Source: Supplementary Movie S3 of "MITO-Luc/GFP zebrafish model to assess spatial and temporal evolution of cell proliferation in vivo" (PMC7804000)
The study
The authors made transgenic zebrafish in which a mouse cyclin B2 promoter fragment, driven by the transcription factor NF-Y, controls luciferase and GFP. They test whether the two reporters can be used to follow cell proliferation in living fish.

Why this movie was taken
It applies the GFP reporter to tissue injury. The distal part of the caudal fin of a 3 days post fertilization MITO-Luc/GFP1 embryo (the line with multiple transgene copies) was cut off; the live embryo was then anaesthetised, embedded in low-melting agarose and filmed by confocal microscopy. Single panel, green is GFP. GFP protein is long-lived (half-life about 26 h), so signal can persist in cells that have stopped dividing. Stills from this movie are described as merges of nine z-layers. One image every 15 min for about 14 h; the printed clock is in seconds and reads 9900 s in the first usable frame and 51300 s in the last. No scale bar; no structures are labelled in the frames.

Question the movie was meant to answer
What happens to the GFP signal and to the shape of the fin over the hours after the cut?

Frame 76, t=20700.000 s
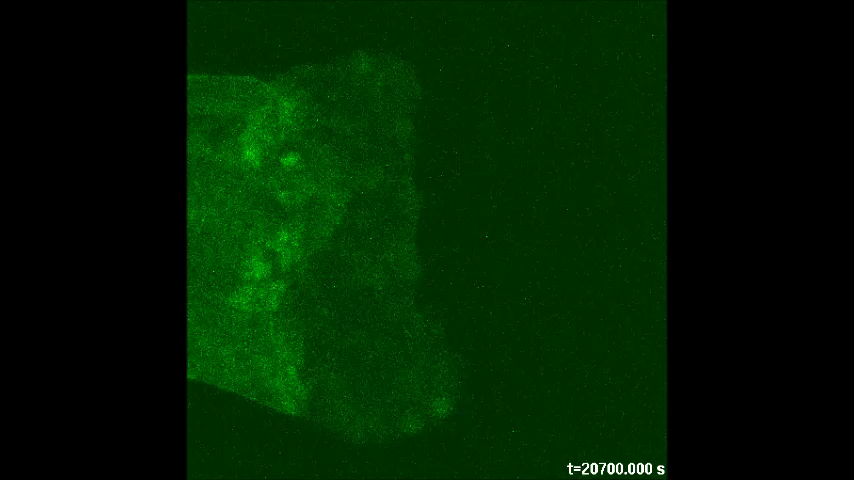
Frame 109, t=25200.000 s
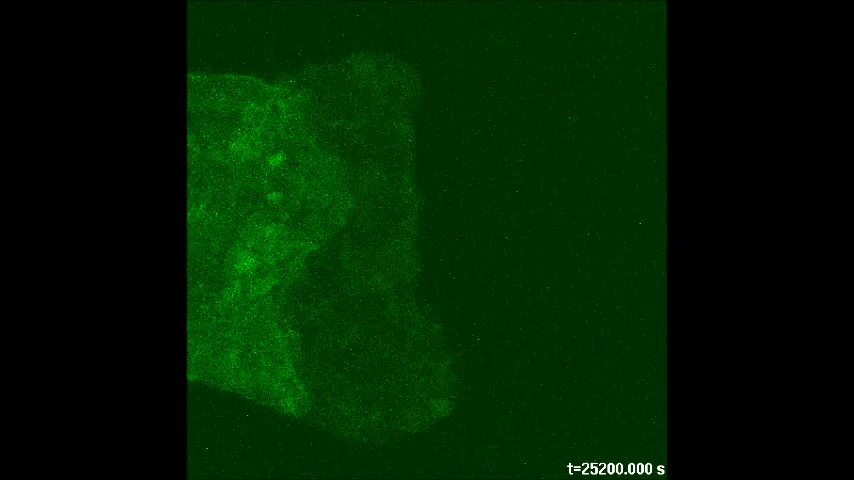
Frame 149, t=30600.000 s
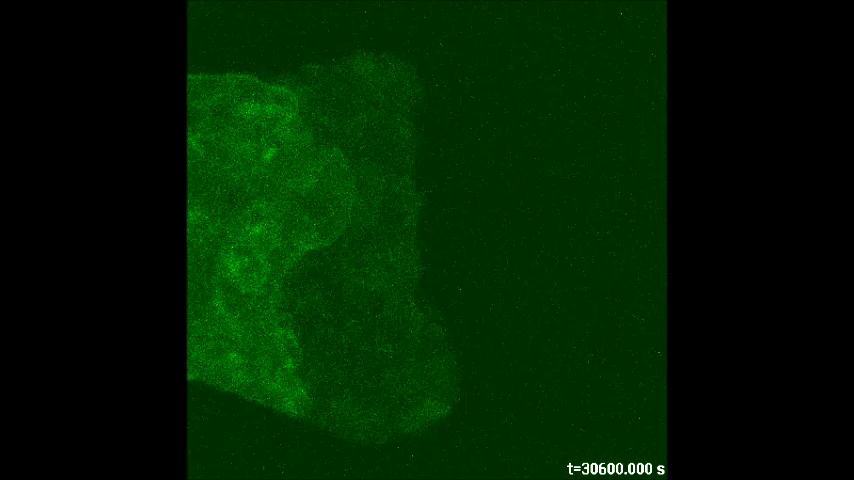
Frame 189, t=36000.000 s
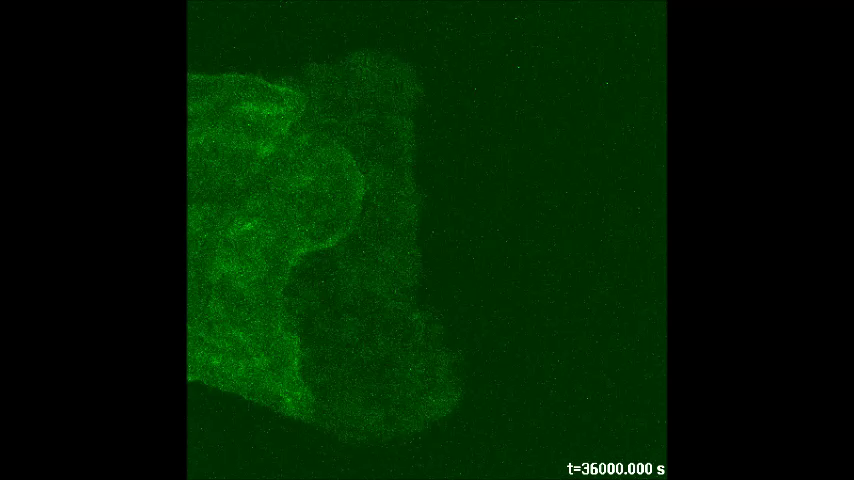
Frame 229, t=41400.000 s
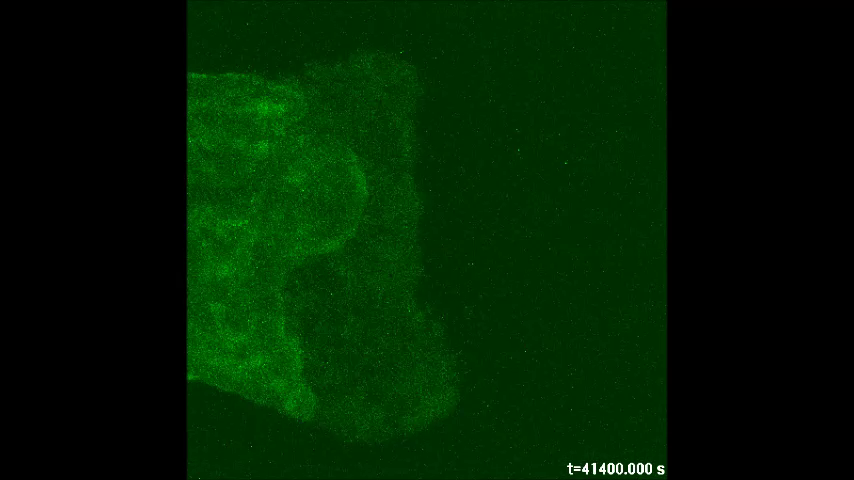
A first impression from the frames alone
A rounded lobe slowly pushes out of the trunk tip, stalls, and becomes a GFP-bearing shell around a GFP-poorer core. Seen: a convex edge appears around frames 76-87, advances mainly between about frames 121 and 181, then holds as a stable dome for hours while its core dims and its rim stays. The cut margin does not move. The background does not mention such a structure. Known: tail cuts that reach the notochord can extrude a bead of notochord cells, but within minutes. Inference: this may be a slow, sheath-contained herniation of the notochord end, driven by turgor or body-axis contraction, in a tail described only as cut in the distal fin. Swelling of another axial tissue, or a deeper layer tilting into the nine imaged planes, remains possible.

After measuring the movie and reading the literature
Cut fish tail grows a notochord bead
In one fish, over about nine hours of filming after a tail cut, a rounded bud with a glowing rim and a dimmer core takes shape at the end of the body axis; the paper's own bright-field picture makes it very probably the well-known notochord bead, which the authors describe as blastema growth.

Limits first: this is one lobe in one fish, with no notochord marker, no z-stack and no matched uncut control. When a larval zebrafish tail is cut through the notochord, cells bulge from its open end as a 'notochord bead'. The lobe is very probably that bead.

What is seen. The cut margin stays within about 3 px and there is no drift. From 2.75 to 5.5 h bright tissue on both flanks withdraws about 30-35 px while the midline stays put, which alone makes a convex profile. The midline edge then advances about 24 px, fastest at about 8-9.5 h, and nearly stops after 11 h. On 17 of 17 rays around the axis the edge moves outward. The core falls from 37.6 to 22.8 while ventral trunk falls only from 45.3 to 43.0. Two results qualify the first description: the sides of the lobe keep spreading after the tip stops, so it flattens, and a midaxial trunk strip also dims, from 40.6 to 30.8.

What it is. The bright-field image closing Fig 5A shows a refractile bulb, wider than the axial rod it continues, with bubble-like contents, where the GFP dome lies (matched by eye). The authors call the process 'blastoma' growth and no mention of notochord extrusion was found. Because bead and blastema-like tissue overlap in the literature, their label is imprecise rather than simply wrong.

What is known. A two-colour line shows vacuolated cells inside and sheath cells outside the bead after amputation at 3 dpf (PMC8437957). Bead formation and a pressure or contraction mechanism are published (PMC6167316). Proliferation in the bead is reported; long-lived GFP here does not show current division.

What does not fit. Published beads appear within minutes to three hours; this edge still moves at 9-11 h, with fin beyond it. The paper describes a fin cut, and fin-fold-only cuts are reported not to make a bead, so notochord injury is inferred. No contour was present at the final position before about 9 h: the drop there was 0.0-3.2 grey levels, against 24.0 later. Simple uncovering of a GFP-visible bead is thus unlikely, but a GFP-dark bead later coated by GFP-bearing cells remains possible. Slow herniation, and its driving force, are therefore untested. A notochord and sheath reporter with z-stacks, filmed from the cut, would decide.

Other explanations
1. Mesenchymal blastema at the stump (the authors' 'blastoma growth'), about 7%. For: timing, proliferation reporter, late broadening of the contour. Against: smooth outline, proximal to an unmoving margin, continuous with the axial rod, bubble-like contents. Bead and blastema-like tissue overlap in the literature.
2. Tilt or focus change alone, about 4%. Against: no in-plane drift, flat ventral trunk signal, 17 of 17 rays moving outward; fin texture 1.4-1.9 and margin slope 1.4-2.0 show no steady trend that would signal refocusing. These are weak proxies in a nine-layer merge; a partial contribution is possible.
3. Swelling of another axial tissue or a blister, about 3%: in bright field the rod runs into the bulb.
4. Codec, bleaching or display artefact, about 1%: the bulb exists in bright field.
Within the bead reading, the timing stays open: true late bulging, or an early GFP-dark bead gaining or being covered by GFP-bearing cells, roughly 55:45 (judgement, not measured).

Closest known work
Nearest: PMC8437957 (opened by keyword): 3 dpf tail amputation, vacuolated cells inside and sheath cells outside the bead, with a movie; bead shown at 3 h. Same: age, position, core/shell. Differs: deliberate posterior-trunk cut, earlier bead.
PMC6167316 (opened by keyword): bead within minutes of tail excision; contraction (4.4% by 2 h) and pressure proposed. Differs: tempo; bead sits on the stump.
PMC9828577 (opened by keyword): proliferative, blastema-like bead; none after fin-fold-only cuts.
PMC5811212 (opened by keyword): wt1b:GFP from 7 h after 3 dpf amputations, moving toward the cut; sheath-cell stopper after needle injury. It reports a response after tip-of-notochord cuts.
PMC6309551 (opened by keyword): says the opposite for tip-of-notochord cuts; a bulge at about 5 min marks needle injury.
PMC3527495 (opened by keyword): fin-fold wound contraction by 1 h; no bulge in the passages read.
PMC5313160 (opened by keyword): cuts just beyond the notochord; no bulge mentioned in the passage.
Left as new: only the apparent delay, the strip of fin beyond the lobe, and this reporter's GFP in the rim, in one fish.

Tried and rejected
In-plane drift. Bleaching as the cause of core dimming (ventral trunk control), with the caveat that the midaxial trunk strip also dims. Static unmasking of a GFP-visible contour. Threshold edge was noisy on some rows, so the steepest-gradient edge was used; even that fails on five upper rays at 5.25 h. Lobe area mixed flank withdrawal with advance, dropped. Circle fit was meant to give bead size but its radius is unstable (43-90 px) and was not used as one. The frame-169 step was mapped and is a local fin patch. Bright-field overlay could not be computed: the figure is not in the sandbox, so the match was read by eye. Two searches for slow or enclosed bulging returned no closer case.

